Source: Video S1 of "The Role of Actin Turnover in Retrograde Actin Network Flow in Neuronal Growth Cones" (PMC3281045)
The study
The authors culture bag cell neurons of the sea slug Aplysia californica on poly-lysine-coated coverslips and use drugs, live imaging and electron microscopy to ask how the recycling of actin filaments relates to the movement and structure of the actin network in growth cones.

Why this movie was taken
It follows one growth cone before and during treatment with jasplakinolide, a membrane-permeable drug that binds and stabilizes actin filaments. The neuron was injected with Alexa-568-labelled actin, shown in greyscale; brighter means more labelled actin, and speckles serve as markers of network movement. Single panel, spinning disk confocal, 100x objective. The paper divides the growth cone into an outer peripheral domain (filopodia and actin veils), a transition zone and a central domain. The on-screen label gives the solution: vehicle (0.05% DMSO) for the first 5 min, then 500 nM jasplakinolide. One frame every 5 s, about 15 min in total according to the caption; no clock is visible in the frames supplied. Scale bar 10 µm.

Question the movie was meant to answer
Does the distribution or movement of actin in the growth cone change after jasplakinolide is added, and if so where and how soon?

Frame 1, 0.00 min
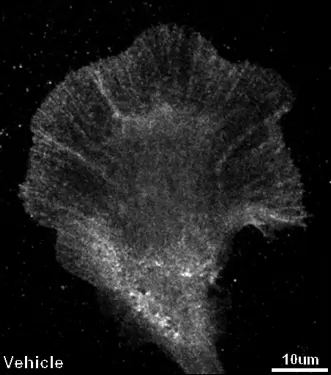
This is the growth cone of an Aplysia bag cell neuron, the motile tip that steers the axon, spread flat on poly-lysine and held in vehicle, so it is in its baseline state. Its peripheral domain is a broad fan in which fine radial filopodial actin bundles run inward from the edge between veils of finer speckled network, with a few thicker ribs that are probably merged or bent bundles. At the inner ends of some of these, an irregular band of denser actin marks the likely transition zone. The central domain, which in these cells holds microtubules and organelles, is dimmer and lacks radial order, while the brightest clumps lie at the growth cone's neck and along the axon margin. Labelled actin reports monomer as well as filament, and thicker cytoplasm adds signal, so brightness there is not purely polymer.

In other work on these cells, filaments assemble at the leading edge, myosin II pulls and polymerization pushes the network rearward, and filaments are severed and recycled near the transition zone. Jasplakinolide should block that disassembly, testing whether flow and actin distribution depend on turnover. One frame cannot show flow, but the intact bundles and speckles provide the markers to follow.

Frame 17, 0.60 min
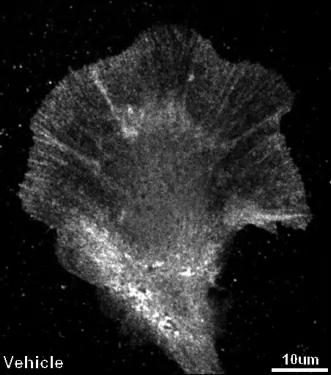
Retrograde flow is now visible as the growth cone's baseline behaviour. The inner end of the thick rib on the upper left of the fan slides toward the central domain by roughly 3-4 µm, and its bent base gathers into a dense clump in the transition zone. That works out at about 5-6 µm/min, close to flow speeds reported for these cells. The leading edge barely moves, so assembly at the rim probably replaces network about as fast as it is carried away.

Other ribs change their inner course while staying anchored near the edge, and bundles at the lower right flank draw together into one straighter, denser cable, perhaps through myosin II pulling or crosslinking. By contrast, the bright clumps at the neck hold position, so this actin does not share the peripheral flow. The neck brightens somewhat, but focus or thickness could explain that. Since vehicle is still present, these rearrangements set the range of normal variation.

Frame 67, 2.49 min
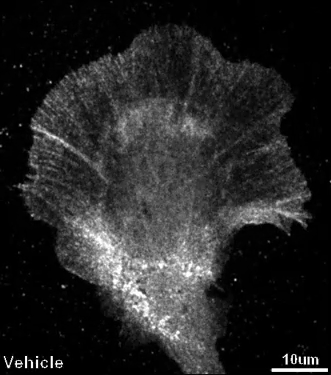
The growth cone keeps its outline while its peripheral actin is steadily replaced, so flow and turnover are both at work in vehicle. A compact actin spot in the distal fan travels about 9 µm rearward, curling into a loop and then a streak before spreading into the transition zone. That is roughly 4.5-5 µm/min at a fairly even pace, supporting the earlier flow estimate. It may be a buckled filopodial bundle or a small ruffle; a straight radial bundle now trails behind it.

The upper-left rib and the clump at its base largely fade into the diffuse transition-zone arc. That is probably severing and recycling, the step jasplakinolide should inhibit, although dispersal or a shift out of focus would look similar. Meanwhile the left rib becomes a sharper, continuous cable, probably by bundling, while the dense cable on the lower right flank splays into several spikes, so its earlier gathering was reversible. The neck clumps still largely hold position.

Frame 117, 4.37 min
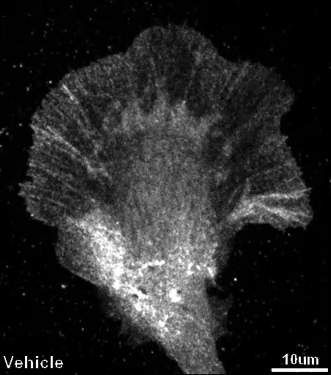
The growth cone is still in its vehicle baseline, with actin rearranging inside a nearly fixed outline. The smooth transition-zone arc becomes scalloped, with short tapering projections reaching into the periphery from about 3.7 min. These are probably the inner ends of radial bundles meeting the zone where filaments are bent, severed and recycled. The left rib fits that picture: its inner end thickens, then hooks into a kinked clump while the shaft dims and frays, though loss of focus could contribute. A new short bundle sharpens on the upper left, and the lower right spikes regroup into two cables converging at their bases.

Neck actin is less static than its fixed position implied. A new clump appears by about 2.8 min and brightens in place until roughly 3.7 min, while nearby spots condense into a short streak. This suggests local assembly or gathering independent of peripheral flow, perhaps around membrane compartments, since small dark voids lie beside some clumps. Because it precedes jasplakinolide, new neck clumping alone cannot later be credited to the drug.

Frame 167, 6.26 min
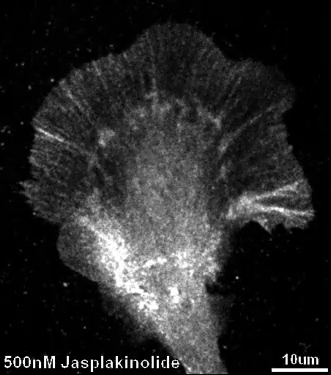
The growth cone has only just met jasplakinolide: the label changes at about 5.65 min, so the drug has acted for well under a minute, and the peripheral network shows no clear stop or collapse. The fan keeps its outline and radial bundles, and around the switch its speckled network still flows inward at about 5-6 µm/min, essentially the vehicle rate.

The transition-zone arc is the main change. It gathers into a peaked mass by about 5.0 min, then fades to a diffuse haze by 5.6 min, still in vehicle, so this loss reflects ordinary turnover, helped by focus beginning to lift away from the coverslip. After the switch, the arc contains smaller separate patches, including a new clump at its left end that persists from 5.95 min. These could be early stabilized remnants, but baseline clumps looked similar.

The left rib extends inward and bends, then its inner part dims while its outer shaft stays sharp. A long bundle on the right, already forming in vehicle, gains a denser inner end, and the lower right cables separate distally. Neck clumps shift only within their earlier range.

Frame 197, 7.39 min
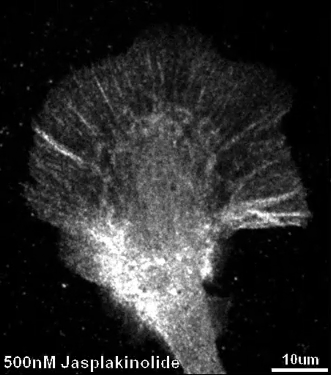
Jasplakinolide has now had about 1.5 min to act, and the growth cone responds in two ways at once: its retrograde flow slows and its rim thins. The peripheral network, which moved at 5-6 µm/min in vehicle, moves at about 3.3-4.1 µm/min by 7.0-7.3 min on every side of the fan. Over the same time the outermost 2 µm loses roughly a third to a half of its actin signal, while the network 4-7 µm further in is almost unchanged, so a focus shift alone does not explain it. The edge itself recedes by no more than about 1 µm. Rim assembly is probably falling, which would remove both new network and its rearward push. In fibroblasts too, the same dose strongly slowed the retrograde movement of surface beads [PMC5299216].

Several upper-left bundles now stand out sharply behind the faint margin, and the left rib's bright segment extends roughly 5 µm inward, so flow is slowed rather than stopped. The transition-zone clump at the arc's left end disperses by about 7.0 min, so it was probably not a stabilized remnant.

Neck actin becomes broader and denser, with a new column along its right margin after 6.8 min. Focus has lifted off the coverslip since the switch, which favours thick regions, so the general brightening is not yet evidence of drug-driven accumulation.

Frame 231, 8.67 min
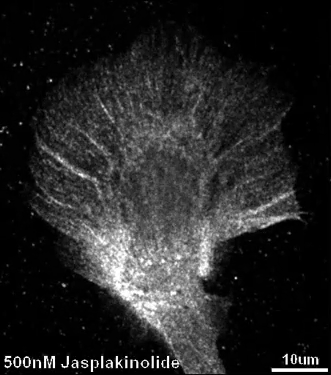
Two to three minutes into jasplakinolide, the growth cone's flow has roughly halved but has not stopped. The network at the apex, right shoulder and right side now creeps inward at about 2.4-3.2 µm/min, against 5-6 in vehicle. The left flank is the exception: its network holds about 4 µm/min, and the left rib's inner end advances roughly 6 µm and bends into a hook. The rim keeps thinning, to about a third of its vehicle signal at the apex, and the rib's outer end dims, as expected if network is still carried inward faster than the edge resupplies it. Loss of the push from edge assembly would explain slower flow; whatever still pulls, probably myosin II, acts unevenly.

The central domain darkens from about 8.0 min and the neck and axon shaft dim with it. This is probably optical rather than monomer depletion: debris stuck to the coverslip brightens over exactly the same interval, so focus has dropped back toward the glass and samples less of the thick cytoplasm.

Both lower flanks draw in by about 1-2 µm. The right spikes regroup into two cables, the adjoining neck-margin actin condenses into a compact column, and new bundles sharpen on the lower left. Continuing contraction with weaker edge assembly could explain this.

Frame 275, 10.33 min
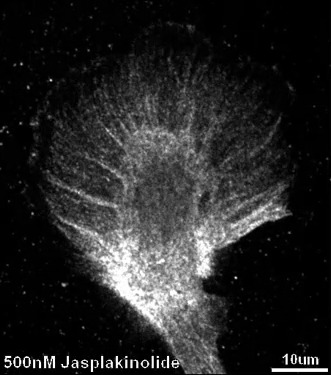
Over four minutes into jasplakinolide, the growth cone's rim and actin network come apart: the edge stays nearly in place while the network keeps moving inward. An actin-poor strip opens from about 9.2-9.5 min and reaches roughly 2-3 µm on the left and 4 µm at the apex, leaving only a faint actin rim that probably marks the plasma membrane. New filaments are evidently no longer filling the gap, probably because monomer or free barbed ends are scarce while myosin II still pulls.

The apical network slows further, to about 2 µm/min, while the left flank and its rib keep about 3.5 µm/min and turn increasingly toward the neck. The rib's outer end leaves the edge, and the right flank's tip draws in about 2 µm as its cables thicken.

Neck, right-margin column and transition-zone arc all brighten by about 30%, mostly between 9.1 and 10.2 min, consistent with stabilized filaments piling up. The axon shaft brightens almost as much and the central domain somewhat less, so a small focus change probably contributes.

Fine lengthwise actin fibres now stand out in the axon shaft. Its texture, which in vehicle reshuffled within tens of seconds, keeps the same pattern for a minute or more, as expected if filaments are no longer turning over.

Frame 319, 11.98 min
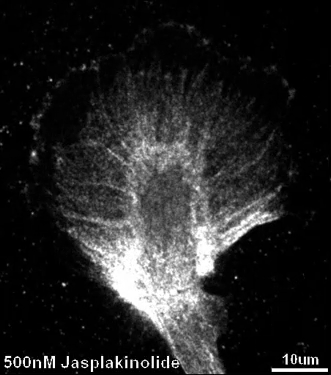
The growth cone's peripheral network keeps pulling away from an edge that stays put, and the actin is now compacting around the central domain. The actin-poor gap widens to about 8 µm at the apex and 6-7 µm on the upper left, and the right shoulder has detached as well. The apical and right-shoulder network now flows at about 1.6-1.9 µm/min, a third of the vehicle rate. The left flank still moves at about 3.5 µm/min, largely along the margin toward the neck, so it leaves less of a gap and detachment is uneven. The rim persists as increasingly distinct puncta, perhaps adhesion-held remnants or slight residual assembly that no longer builds network.

The transition-zone arc moves inward by about 2 µm, and its side bands thicken and close in on a narrowing central domain. The left rib's inner end kinks neckward. Myosin II is probably still contracting filaments that jasplakinolide keeps from being severed and recycled, so they pile up instead.

The neck and right-margin column brighten most between 11.3 and 12.1 min. The central domain and axon also brighten then, by about 15%, as focus lifts slightly, so part of the rise is optical; the inner edge of the arc gains more than 40%, which points to real accumulation there.

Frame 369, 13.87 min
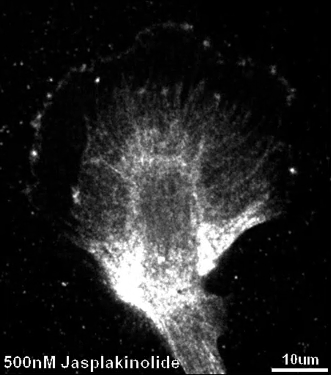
The growth cone's stabilized actin keeps contracting toward the neck, and the left flank, which lagged before, has now detached as well. Its actin-poor gap reaches about 8-9 µm, while the apical gap grows to roughly 10 µm, receding at just over 1 µm/min, so flow is probably still slowing there. The outer rim stays in place but is reduced to a thin line with puncta, consistent with a spread membrane that no longer builds network behind it.

A clump on the detached left margin brightens and travels about 7 µm inward and neckward at roughly 3.5 µm/min, faster than the apex, so the pull is uneven. The left ribs fade or merge into the neck mass by about 13.2 min, and the right flank's cables fuse with the neck-margin column into a dense wedge. The transition-zone arc narrows into a transverse band about 2 µm further inward. Myosin II probably still gathers filaments that jasplakinolide protects from recycling.

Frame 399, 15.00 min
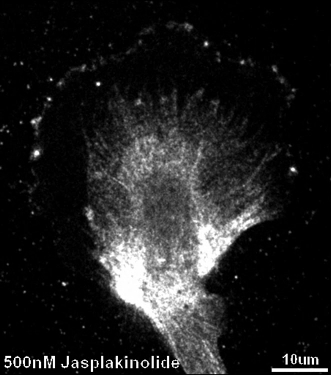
Nine minutes into jasplakinolide, the growth cone still pulls its stabilized actin inward without rebuilding it at the edge. The apical and right-hand network moves at about 1.0-1.4 µm/min, close to its speed two minutes ago, so the slowing has probably levelled off rather than ending in arrest. The left-margin clump continues inward and neckward at about 3.5 µm/min, dimming late, while spikes on the lower left flank withdraw 3-4 µm toward the neck mass. The apical gap reaches about 11 µm, yet the rim puncta stay put, fitting persistent adhesions or membrane-bound remnants.

The transition-zone band loosens into diffuse patches, so stabilized actin can still be redistributed, although focus may contribute. The neck mass and right wedge remain dense.

Overall, flow began to slow and the rim to thin together within about 1-1.5 minutes of the switch; open separation of network from edge followed at about 3.5 minutes. Myosin II contraction is a likely driver of the withdrawal, but this movie does not test it. In another movie of the same study, a growth cone given blebbistatin first also slowed and lost rim actin in jasplakinolide, yet its thinned network stayed continuous with the edge.

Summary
The growth cone keeps a nearly fixed outline by balancing assembly at its edge with rearward flow and recycling of older filaments. In vehicle, the peripheral network moved inward at a steady 5-6 µm/min on every side while bundles formed, splayed and faded, and the transition-zone arc reshaped repeatedly. The label changed to jasplakinolide at about 5.65 min. Flow stayed near its vehicle rate until about 6 min, fell to 3.3-4.1 µm/min by 7.0-7.3 min and had roughly halved by 8.2-8.6 min, except on the left flank, which held about 4. Over the same time the outermost 2 µm of network thinned.

From 9.2-9.5 min the network separated from the edge. The apical gap reached about 4 µm at 10.33 min, 8 µm at 11.98 min and 11 µm at 15.00 min, leaving a thin, punctate rim. Flow levelled off near 1-1.4 µm/min at the apex and right and about 3.5 µm/min on the left, where it turned neckward. Actin compacted around a narrowing central domain and at the neck and right margin. Stabilized filaments probably starve edge assembly of monomer while myosin II keeps pulling, but neither monomer nor myosin was measured.

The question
Yes: both distribution and movement change. Movement responds first or at the same time as the rim: slowing is clear across the fan within about 1-1.5 min of the switch, when the outer 2 µm has also lost a third to a half of its signal. Unmistakable separation follows after about 3.5 min. Flow slows to about a quarter of its vehicle speed at the apex but does not stop. Actin then accumulates around the central domain and neck: at matched focus, the arc, right-margin column and mid-neck are about 35-55% brighter at 12.4-13.6 min than at 4.5 min, while the central domain is slightly dimmer.

Focus lifted off the coverslip after the switch and dropped back at 8.1-9.0 min, so central and neck brightness between about 5.5 and 9 min should not be read as actin redistribution. If the images were exactly 5 s apart, true times are about 10% longer and speeds about 10% lower than given. This is one cell without a prolonged vehicle control, but a second growth cone, in the study's region-tracking movie, slows similarly, from about 5.7 µm/min to 3.4 on average over the first 2.5 min tracked in jasplakinolide and about 2 later.

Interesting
1. The rim stays in place as puncta while the network withdraws (11.98-15.00 min). Adhesions or membrane-bound actin may hold it; persistence is clear, identity uncertain. In the study's blebbistatin-plus-jasplakinolide movie, flow also slowed, to about 1-1.5 µm/min, and the rim dimmed, but the network stayed continuous with the edge for 10 min. That suggests myosin II pulls the network off the edge, while slowing does not need myosin II. Membrane dye, adhesion markers and barbed-end labelling would test what holds the rim.

2. The response is uneven: the apex slows to 1-1.4 µm/min while the left flank keeps about 3.5 µm/min and swings toward the neck, detaching late. The right cables stay extended and merge into a wedge along a smooth concave margin. Local adhesion or myosin II may set the pace; I am confident of the asymmetry, less of the cause. Traction-force and myosin imaging would help.

3. Fine lengthwise actin fibres become visible in the axon beyond the neck by about 9.4 min and persist to 15.00 min, where the signal in vehicle was diffuse and reshuffled within tens of seconds. The difference holds when focus is matched (3.0-5.3 against 11.9-14.3 min), so focus alone does not explain it; slowed filament turnover or bundling probably does. Electron microscopy and longer vehicle controls would decide.

